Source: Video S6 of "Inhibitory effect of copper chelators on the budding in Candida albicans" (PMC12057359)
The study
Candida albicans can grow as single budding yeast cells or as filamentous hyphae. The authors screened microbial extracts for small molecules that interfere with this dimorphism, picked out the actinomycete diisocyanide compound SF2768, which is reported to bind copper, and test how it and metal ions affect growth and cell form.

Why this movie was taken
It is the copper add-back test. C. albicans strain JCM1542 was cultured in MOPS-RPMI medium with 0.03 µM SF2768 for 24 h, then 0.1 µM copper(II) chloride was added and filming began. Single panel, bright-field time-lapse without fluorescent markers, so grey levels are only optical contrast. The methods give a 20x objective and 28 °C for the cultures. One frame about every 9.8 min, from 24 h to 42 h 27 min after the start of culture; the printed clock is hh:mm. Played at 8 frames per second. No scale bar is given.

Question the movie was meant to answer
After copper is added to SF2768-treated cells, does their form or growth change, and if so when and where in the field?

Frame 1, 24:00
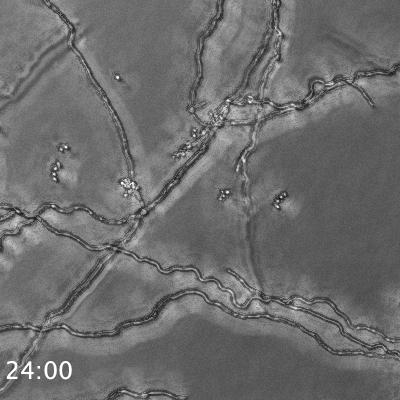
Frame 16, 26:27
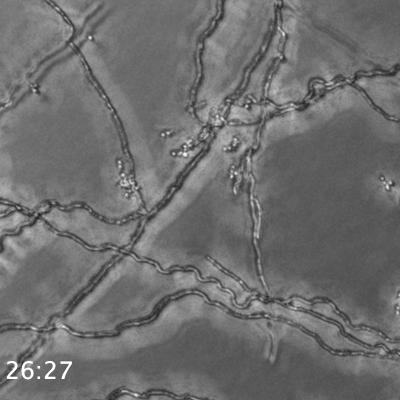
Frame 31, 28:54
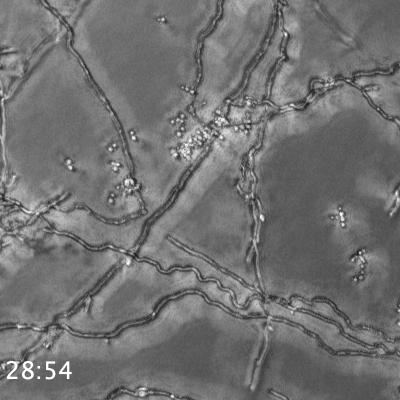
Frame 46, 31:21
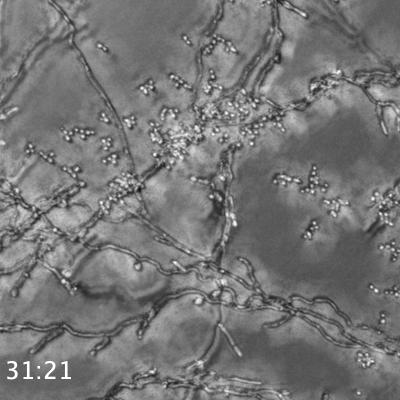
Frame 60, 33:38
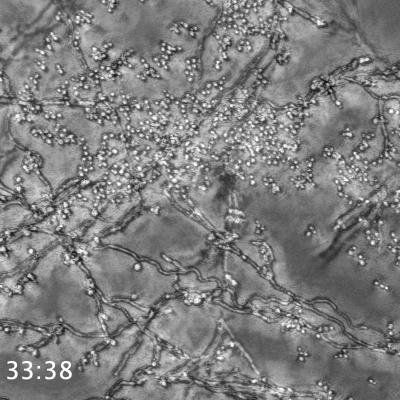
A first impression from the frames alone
Yeast also lag and then proliferate, suggesting release of growth in general rather than a pure form switch. Frames: yeast are present from 24:00 but increase only modestly until about 28:00. They then multiply at the junction and in loose groups away from hyphae, in the same window in which tips speed up and walls branch. A treatment that only switched hyphae to yeast should not speed up hyphal tips or need existing yeast to wait. Inference: SF2768 may limit growth of both forms, and the later yeast dominance may follow from faster yeast multiplication, crowding or farnesol. Cells entering and leaving the field weaken the early counts.

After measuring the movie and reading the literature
Yeast and hyphae restart together after copper
In the one copper movie, the one isolated yeast cell that could be followed stayed unbudded for about four hours after copper was added and then budded as a nearby thread sped up and branches appeared, which fits copper lifting a brake on both forms but does not prove it.

Limits first: this is one copper movie, filmed only from the moment copper was added. There is no filmed water control, and no measurement of copper or farnesol. What follows is timing, not cause.

The question is whether copper turns hyphae into yeast or lets starved cells of both forms grow again. Loose yeast are already present at 24 h. If SF2768 only blocked the change of form, they should keep dividing.

Mostly they do not. Spot counts are nearly flat until about 27 h and then rise at roughly 0.7 doublings per hour, with a hyphal background and cells drifting in and out. The one isolated cell that could be followed (1 of 1) stays unbudded to about 27.8 h and shows a bud at 28.1 h. One pair then goes from two cells to four between 27.9 and about 29.3 h. Hyphae respond in the same window: both tips are fast after about 28 h, one with a clean rise from about 10 to 37 px/h, and branches appear from about 28.4-29 h.

The wait is not sharp. Small free groups appear by 26.4-27.4 h, the second tip moved early and then stalled, and the isolated cell needed another 3.5 h for its third body.

Other movies support a brake on yeast as well. With farnesol, SF2768 leaves scattered groups at 19 h, whereas farnesol alone fills the field by about 14 h, though the treated yeast are slowed rather than stopped. After washout, branches and lateral yeast return at about 28-29 h without added copper. The water control in Fig. 5B hardly changes from 24 to 40 h.

'Growth in general' is too wide. Under 0.09 uM SF2768, tips extend for hours with partial slowing while branches and lateral yeast are nearly absent. New buds and branches are hit hardest. The interpretation is partly supported, and its idea about why yeast later dominate is untested.

The nearest paper is the source itself, which already says that SF2768 blocks budding broadly and that copper restores it; a later review repeats this. I did not find the delay, the waiting yeast or the tip acceleration there. The acceleration is in tension with its statement that hyphal growth was unaffected. Interest is modest: a change of emphasis that trapped cells and a filmed water control would decide.

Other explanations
1. Hypha-to-yeast switch driven by copper (the paper's 'farnesol-like' wording). For: yeast fill the field, and Fig. 5A shows earlier budding with copper alone. Against as the sole account: tips speed up, branches form and the followed yeast waited; washout gives the same outcome without added copper, though fresh medium carries trace copper. As sole cause about 12%; a contribution to yeast dominance is not excluded.

2. Selective block of starting new buds and branches, with tips largely spared. For: S2 tips extend for hours while branches and lateral yeast are nearly absent, and the paper says this. Against: tip 1 rose fourfold after copper, and S2 tips slow. About 25%; it overlaps with the best explanation and differs only in whether tip growth is limited too.

3. Cells drifting in and out make the early counts. For: groups leave on the left and enter on the right. Against: the isolated cell and the doublet. As whole explanation about 12%.

4. Escape with time, or disturbance from adding liquid. Against: Fig. 5B water control, stills only. About 7%.

5. Focus or optics. Stable field, but tip 2 changes focus. About 5%.

6. Why yeast dominate later (faster division, crowding, farnesol): cannot be decided here.

These overlap and are not meant to sum to one.

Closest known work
Nearest, opened: PMC12057359 (the source). Same: SF2768 blocks budding in yeast and hyphae and copper restores it. Left as new: only the timing in S6, the followed waiting yeast cell (1 of 1) and the tip acceleration (clean in 1 of 2 tips).

Opened: PMC13500777 (2026 SF2768 review, Candida passages): repeats that budding and hyphal branching fail and copper restores them, and that inhibition reflects copper sequestration. No kinetics in those passages.

Not opened, abstract openings only: PMC7248230 (C. albicans transcriptome under copper depletion and excess); PMC5198983 (low-copper adaptation by SOD enzymes and alternative oxidase); PMC10820326 (iron chelator BPS inhibits growth, and cells given haemoglobin resume as hyphae, a check: a similar metal-release logic with a different metal and form); PMC8139900 (subapical compartments arrested in G1 until lateral yeast emerge).

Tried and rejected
- Automatic linking of the isolated cell failed twice and was replaced by hand-seeded crops.
- Kymograph fronts jumped by up to 15 px for tip 1, so its positions were read by eye; tip 2 kept the kymograph values.
- Counts at higher thresholds were too sparse before about 27 h and were not used.
- Textured area mixes forms, so it is used only as total growth.
- Speeds were not compared across movies in micrometres because the figure scales differ and panels may be cropped.
- Immigration as the whole explanation was set aside because two single objects grow within view.

